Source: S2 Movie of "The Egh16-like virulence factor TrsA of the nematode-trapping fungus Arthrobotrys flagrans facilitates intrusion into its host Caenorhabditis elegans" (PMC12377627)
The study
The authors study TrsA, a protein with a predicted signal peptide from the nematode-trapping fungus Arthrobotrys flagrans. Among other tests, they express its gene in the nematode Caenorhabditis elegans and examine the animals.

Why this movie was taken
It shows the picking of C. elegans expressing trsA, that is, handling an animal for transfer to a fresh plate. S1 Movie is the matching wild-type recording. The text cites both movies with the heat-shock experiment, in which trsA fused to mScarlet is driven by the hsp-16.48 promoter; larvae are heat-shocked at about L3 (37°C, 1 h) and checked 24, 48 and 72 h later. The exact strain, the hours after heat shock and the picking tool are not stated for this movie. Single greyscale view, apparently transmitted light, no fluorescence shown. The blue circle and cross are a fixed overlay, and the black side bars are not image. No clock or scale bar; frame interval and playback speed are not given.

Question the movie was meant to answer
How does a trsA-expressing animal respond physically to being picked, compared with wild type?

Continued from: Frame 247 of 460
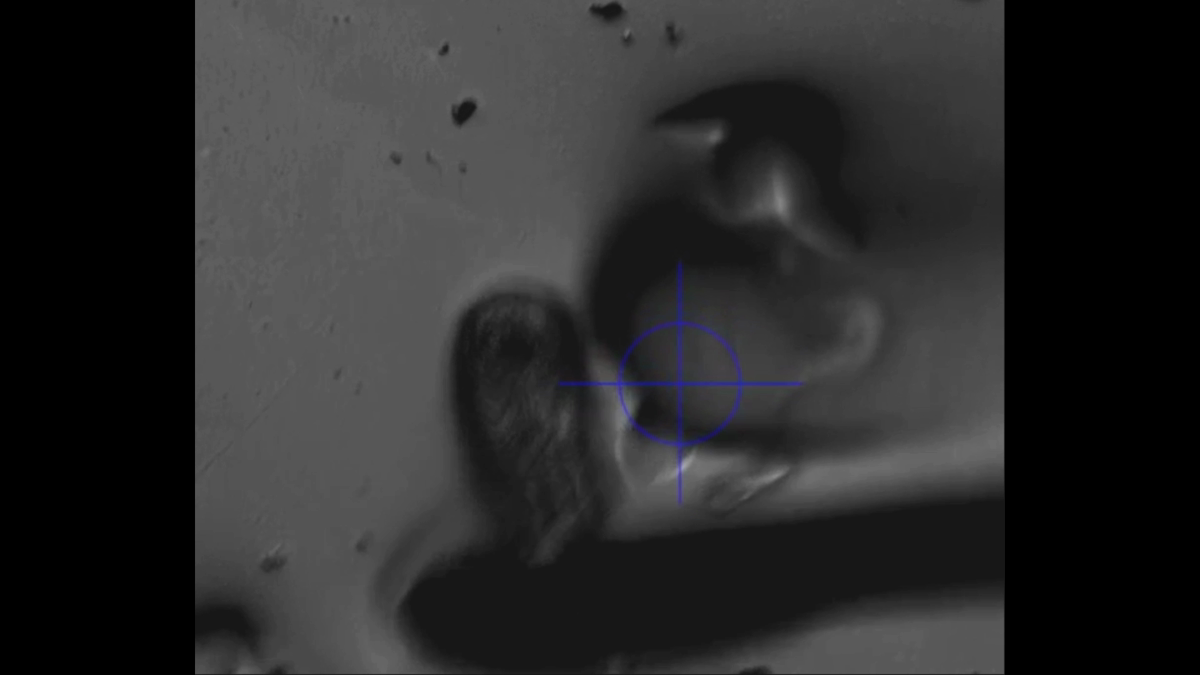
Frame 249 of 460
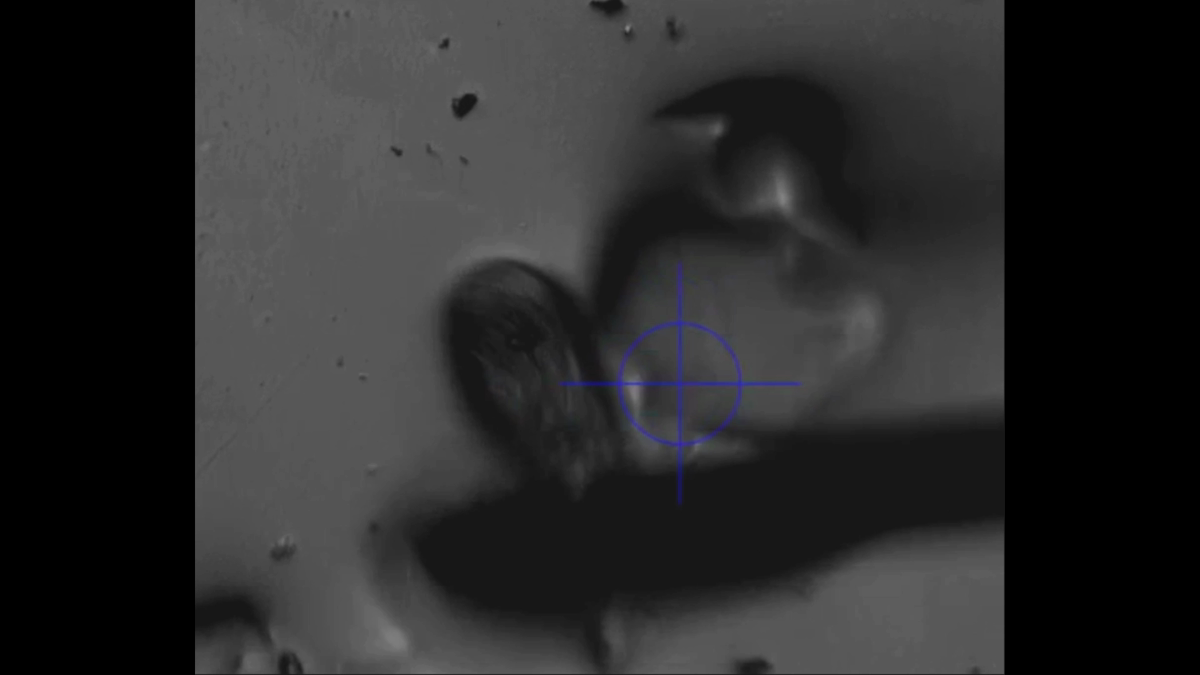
The large animal is again displaced as a passive folded body. It does not move while the pick holds, then is carried along in one step as the pick sweeps toward the bend. The bend shifts ahead of the pick and the visible limbs slant more steeply beneath it. Nearby debris moves the same way but less, so direct pushing adds to movement of the agar. This single step coincides with the pick's, so it gives no sign of muscle contraction or withdrawal, although one step is too brief to exclude a weak response.

Lengthwise streaks and a dark spot near the bend become clearer as the body tilts and refocuses. The streaks could be the compressed slit between the limbs, wrinkled cuticle or internal tissue; they do not show that the wall has failed. The exposed outline remains filled and continuous, with no obvious spill. A narrow form uncovered on the pick's far side could be a limb end, a larva or a groove in the agar.

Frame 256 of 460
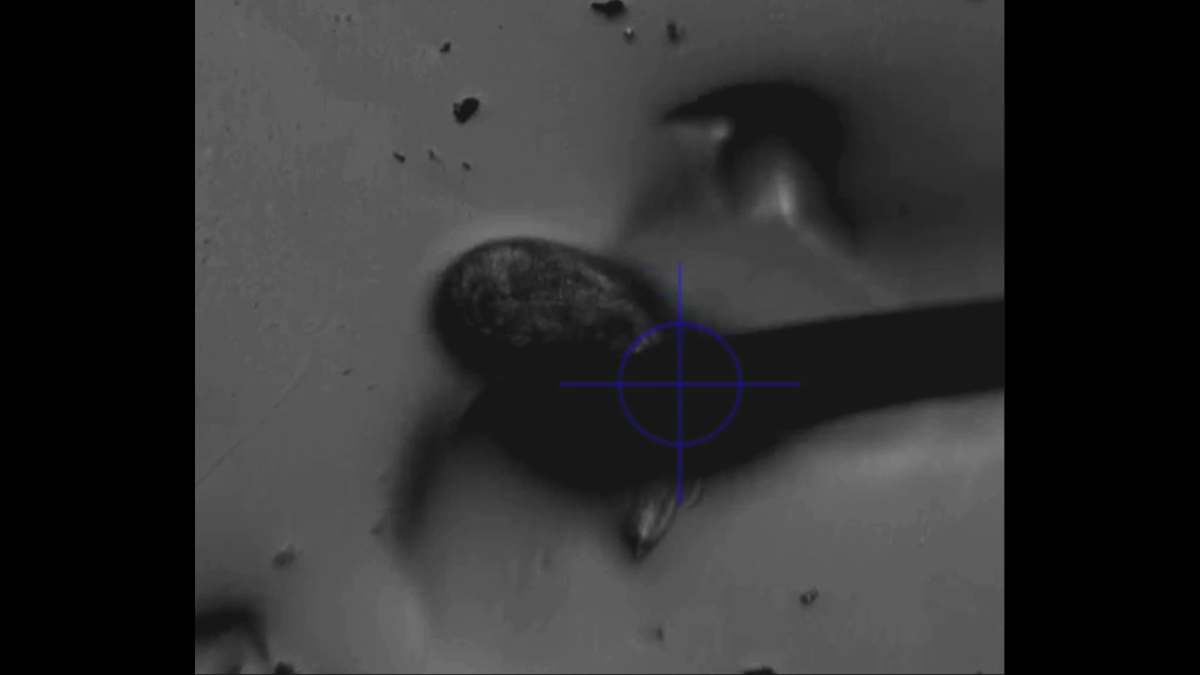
The large animal is again turned by the pick and adds no visible movement of its own. Its exposed bend swings toward lying along the pick during the sweep, stays put while the pick holds, then turns slightly farther when the pick shifts again. Movement that starts and stops with the load points to an external push. No contraction or travelling bend appears during the hold, but the hidden limbs could still be pulling weakly, and the hold is short.

The bend stays rounded and filled with granular contents, so the exposed body wall is still holding them in. The earlier streaks and dark spot give way to this granular texture as the body turns and refocuses, so they were probably temporary wrinkling or optical effects rather than damage. Small bright grains at the pick's edge do not spread, which argues against an obvious leak there.

The narrow form beyond the pick now shows a sharply tapered tip with lengthwise lines. It is more likely a limb end or larva than a groove; its connection to the animal is hidden.

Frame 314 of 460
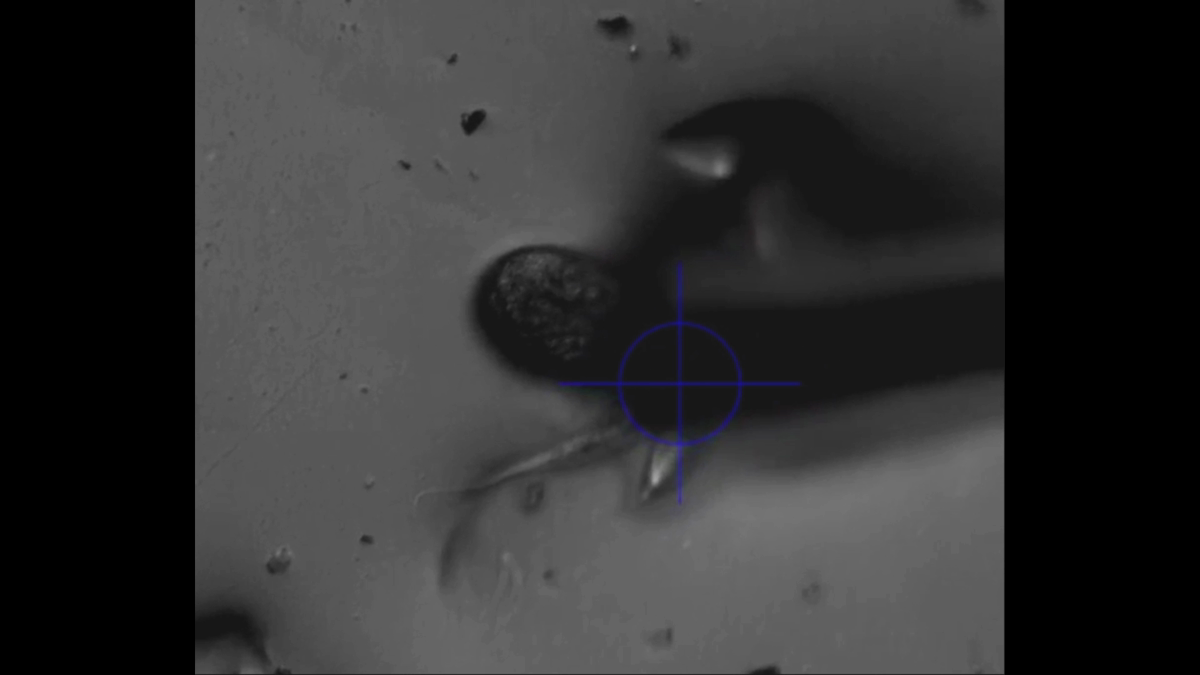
The large animal makes no escape even when the pick is fully off it, yet its limbs are not quite still. No travelling bend, withdrawal or refolding appears. Instead, from about frame 263 the splayed limb end draws back toward the dark junction by roughly an eighth of its exposed length, the bend eases toward the same place, and nearby debris moves only slightly. The drawing-in speeds up as the pick comes back near the agar. Elastic recoil, film tension or local relaxation of the gouge could reel the limbs in without nerve or muscle; a slow, weak contraction is possible.

The narrow form seen earlier is now traceable into the body as a filled, tapered limb, so a limb end replaces the larva or groove reading. Beside it a thinner form tapers into a long fine filament. It resembles the tail seen when the ends first parted, so it is probably the tail limb, although a larva lying there remains possible. If both are limbs, they have been splayed, so fluid sticking them together no longer explains the lack of escape well; weak muscle, failed touch signalling or death still fit.

When the pick presses back, the bend rounds and the limb tip shortens and brightens, probably by tilting. No spill is visible, but the dark junction between the bend and limbs cannot be judged.

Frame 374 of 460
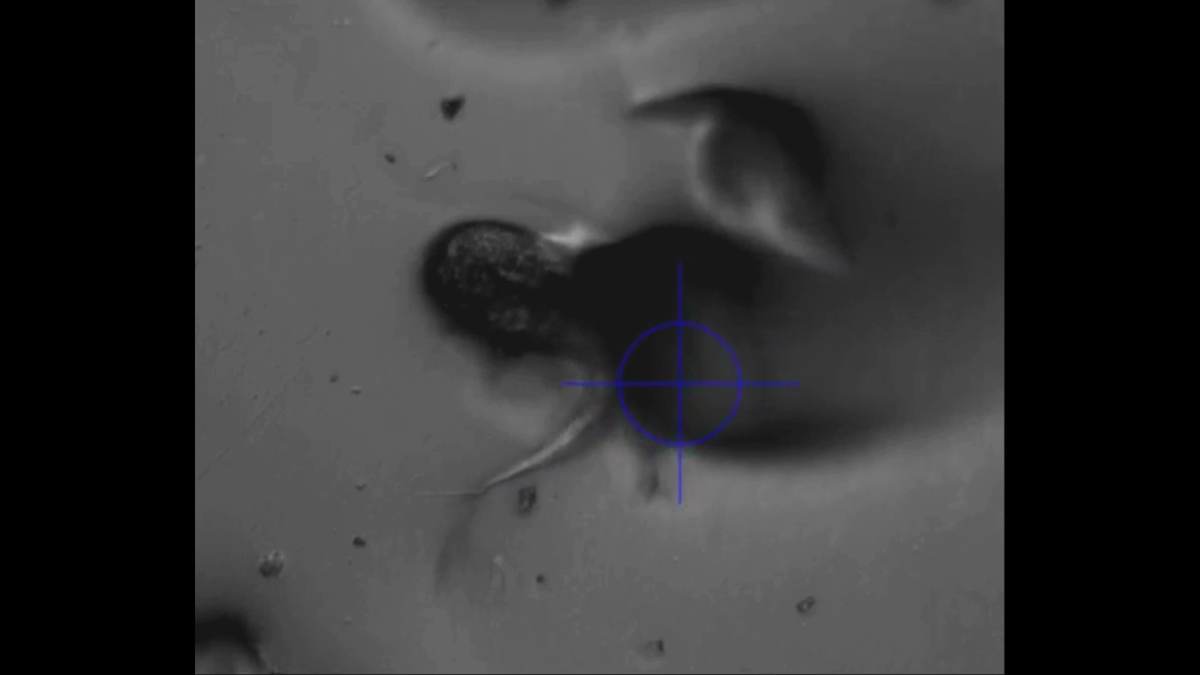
The large animal's body wall now shows a deformation that outlasts the load. Between frames 324 and 334, as the pick crosses the body, the bend is dragged outward, a waist with lengthwise streaks forms beside it, and its previously smooth lower edge becomes uneven, with a small dark knob on it. The tapered limb end is reduced to a faint wisp, hauled away or tilted out of focus. After the pick lifts clear (frames 354-364), the pose and waist persist. A healthy pressurised tube would usually round up again, since internal pressure largely sets the worm's stiffness (PMC10978802), so creased cuticle, lost internal pressure or twisting of the limbs fit, although fluid or gouged agar could hold the shape.

Pale material borders the uneven edge. It could be leaked fluid, lifted cuticle or refraction in a wet groove; it does not clearly spread and granules stay mostly within the bend, so a small tear is possible but not shown. The knob could be debris, a fold or extruded material.

The thin, filament-tipped form bends at its base while its tip stays nearly in place, consistent with a tail stuck to the agar and pulled by the body. No withdrawal or travelling bend follows; the final small shift accompanies agar movement.

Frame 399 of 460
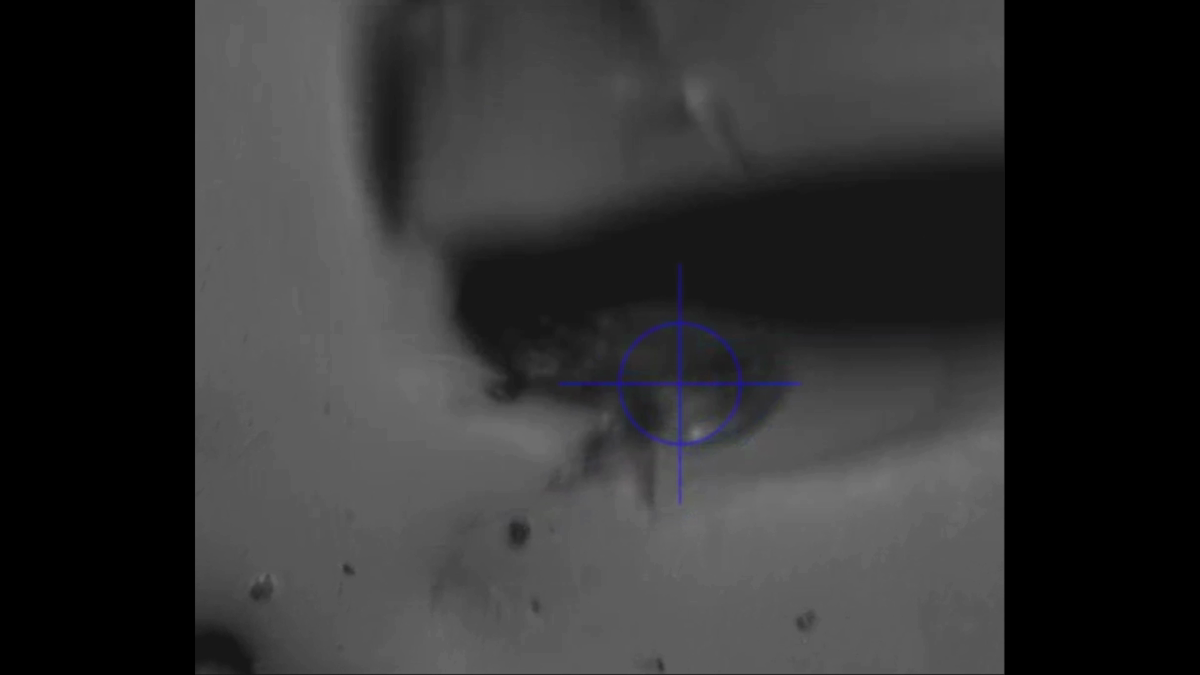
The large animal gives no visible response as the pick returns, and its deformation proves partly reversible. Until frame 395 the bend shifts mainly with the nearby agar debris, so the sinking surface is carrying it. It also turns slightly and regains a smoother, longer outline; the waist softens, and the pale patches beside it fade rather than spread. That weakens my reading at frame 374 of a lasting crease or leaked fluid: surface shape and wet-film refraction probably caused much of it, although small irregularities remain on the bend's edge.

Then, by frame 399, the pick covers the bend. A blurred granular fringe with a small dark knot at its end takes the place of the rounded outline, displaced farther than the debris. A similar knob already stood on this edge by frames 334-350, so the knot is probably not freshly extruded tissue. The change comes in one step with strong tilt and defocus, which can break up an intact outline; crushing, folding or a tear is possible but not shown. A blurred, rounded granular lump also shows beyond the junction, perhaps the other limb end tilted in the groove. The tail-like form blurs too, with no visible withdrawal.

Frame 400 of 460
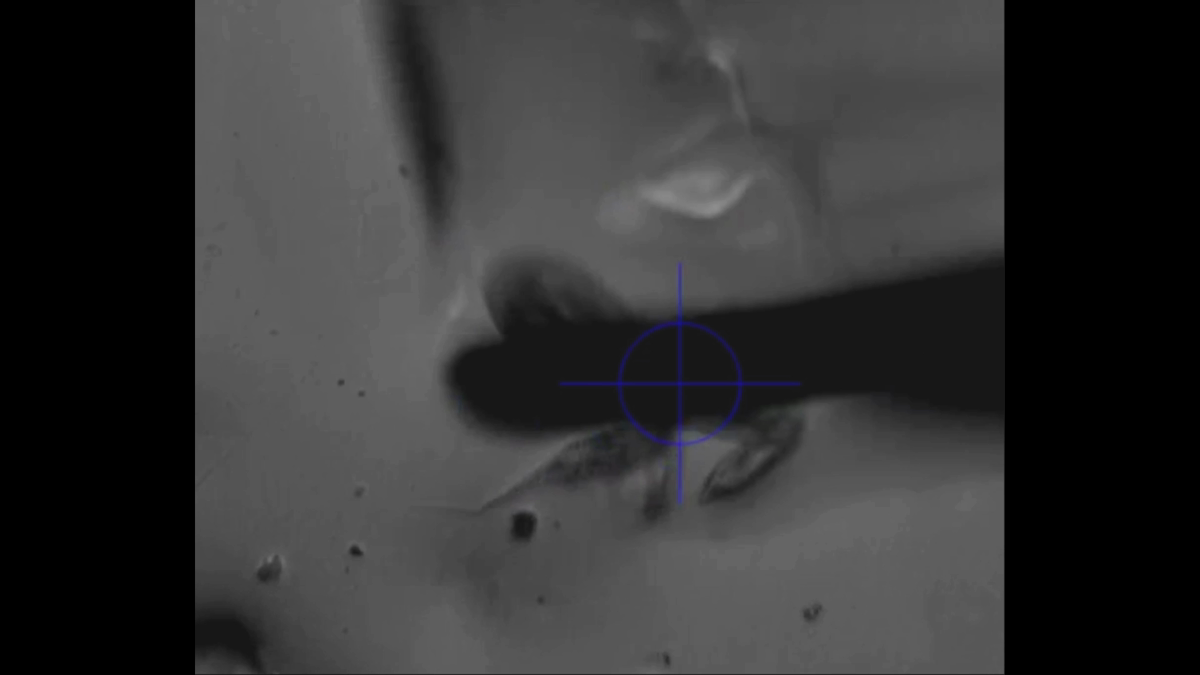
The large animal's body wall probably still holds at the bend. In a single step the pick shifts across the folded body, and a smooth, rounded, filled form, most likely the bend, emerges on its far side. The granular fringe at frame 399 therefore owed much to tilt and defocus, although the region where it lay is now covered, so a small tear there remains possible.

On the near side, the filament-tipped form comes back into focus with granular contents inside a continuous edge, consistent with an intact tail still stuck to the agar. The dull stub beside it stays where it was. Farther along, a separate spindle with a tapered tip and lengthwise lines appears about where the blurred granular lump lay. It may be the other limb end brought up by the push, narrowed by tilting or creasing, in which case the stub is a larva or a mark in the agar; the spindle may instead be a larva. The bright crescent away from the body is probably a wet groove in the agar, not spilled contents.

One step coinciding with the pick's movement gives no evidence of muscle contraction or withdrawal.

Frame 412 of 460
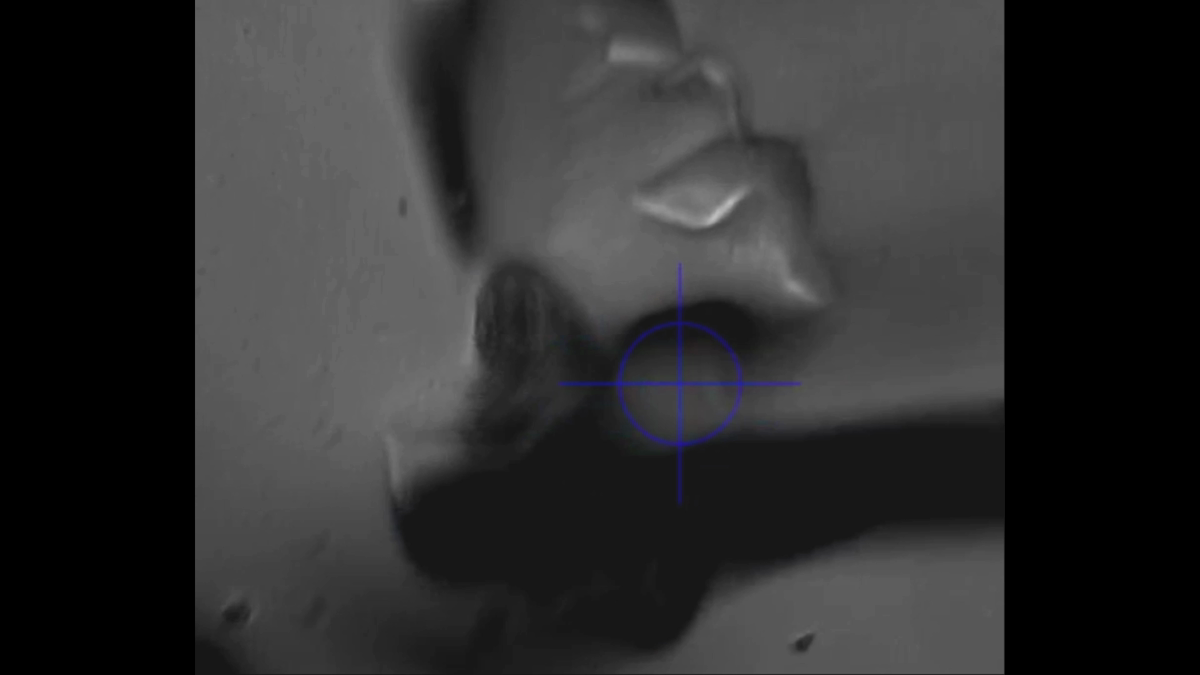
The large animal's bend proves to be a filled tube with a smooth visible wall, and the animal still makes no visible escape. As the pick slides back toward the limb ends, it uncovers an oval packed with granules, most likely intestine or germline, so broad crushing or tearing now looks unlikely. The small dark knot reappears against its lower edge and by frames 410-411 shows as a rounded body about half a limb's width across, separated from the wall by a pale film. A similar knob was there by frames 334-350, so it was probably carried along rather than newly extruded. Debris caught in the fold or an egg would fit; a little extruded tissue, and so a local breach, is not excluded.

The bend barely shifts while the narrow lined form is pushed along with the pick. If that is a limb, the body is being pulled out or skewed around a bend held by wet agar; it could instead be a separate larva. Nothing moves during a brief hold.

Then the pick moves sharply farther away. The visible bend narrows, gains lengthwise streaks and blurs toward the pick, consistent with tension creasing the wall, although tilt in the deforming wet surface could look the same. The knot and limbs are now hidden.

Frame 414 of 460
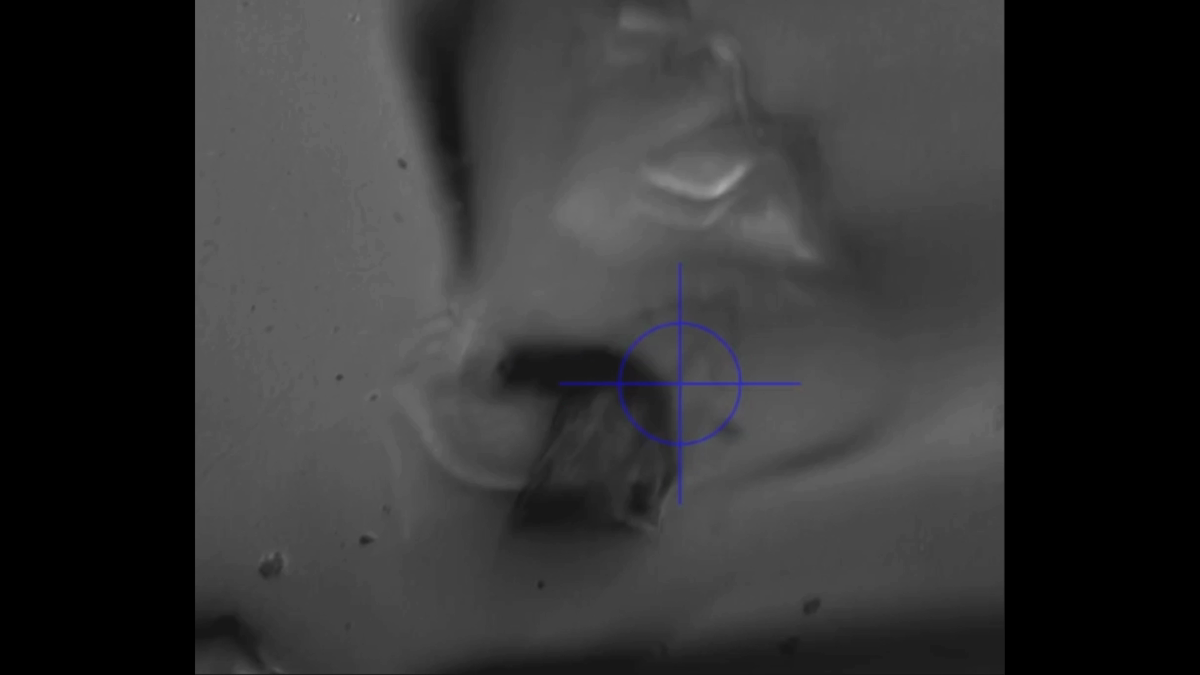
The large animal is dragged into a new pose, too blurred here to show whether its body wall has failed. It is motionless while the pick holds, then within one step the pick clears the body and the smooth oval bend is gone. In its place lies a dark bar joined at an angle to a flat-sided stretch with lengthwise lines and two dark corners. Nearby debris moves the other way as the agar relaxes, so the body was dragged relative to its surface rather than carried by it.

The two corners could be the tips of two limbs lying side by side out of focus, which needs no damage. A body wall buckled or twisted under the pull could look similar. A pressurised tube should resist such sharp folds, and puncture softens the worm by lowering its pressure (PMC10978802), so lost pressure or a tear is possible but not shown. Part of the body may also be buried in the gouged agar. The pale arcs alongside are probably groove edges or wet film, although leaked fluid is possible; no granules visibly spread. One step is too brief to judge an escape response.

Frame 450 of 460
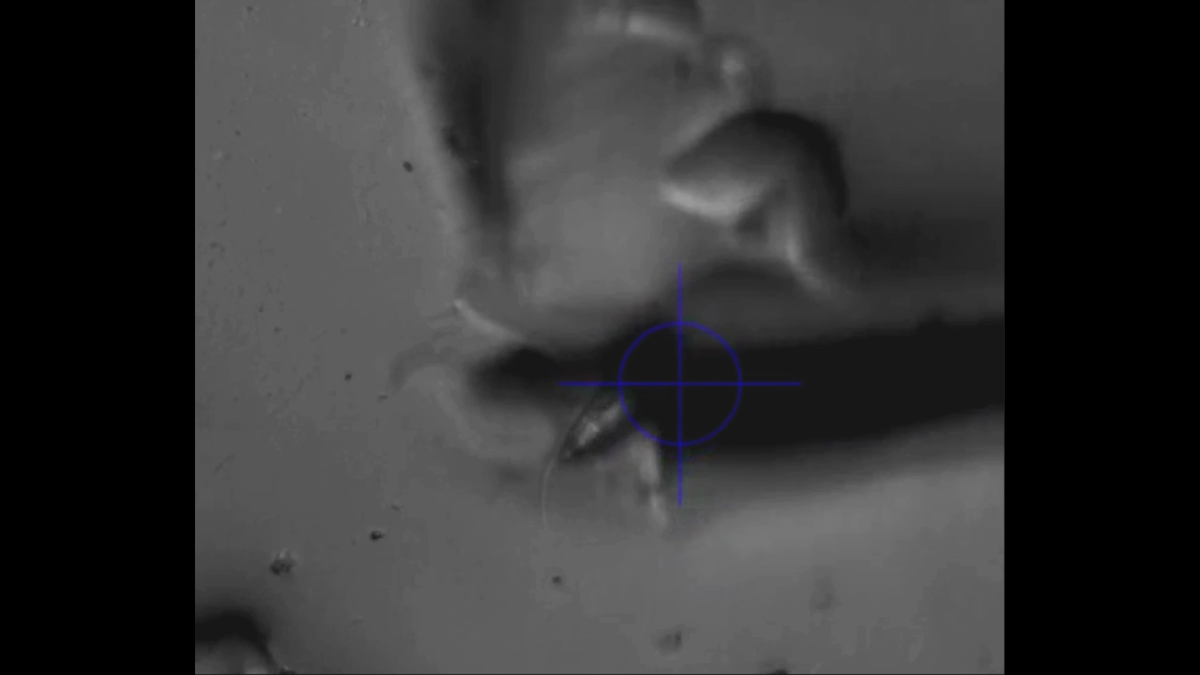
The large animal still makes no escape during its longest recent release from the pick, but it is not motionless. From about frame 418 until the pick returns near frame 444, the granule-packed limb draws back steadily toward the dark bar by more than a quarter of its exposed length, slowing as it goes, while a nearby speck on the agar stays fixed and the narrow lined form beside it moves far less. The limb keeps its shape, with no travelling bend. Recoil of a stretched body, film tension or local closing of the gouge could pull it in; slow, weak muscle shortening is not excluded. Release after such strong handling would normally allow an escape, so weak muscle, failed touch signalling or death still fit; sticking to the gouged agar could add to it.

The flat-sided stretch at frame 414 resolves into two separate forms, so blur and tilt explain much of it. One is the tapered limb, its granules inside a continuous edge. A fine filament becomes visible beside its tip as it draws back, suggesting the tail, although its breadth and dark tip resemble the limb end seen before frame 314. The narrow lined form may be the other limb, creased, or a larva. The dark, lobed bar could be the bend tilted into the groove or a shadowed groove; extruded tissue is not excluded, but nothing visibly spreads.

By frame 450 the pick covers the junction, and the tapered limb shortens further and brightens, probably tilting as the agar dips.

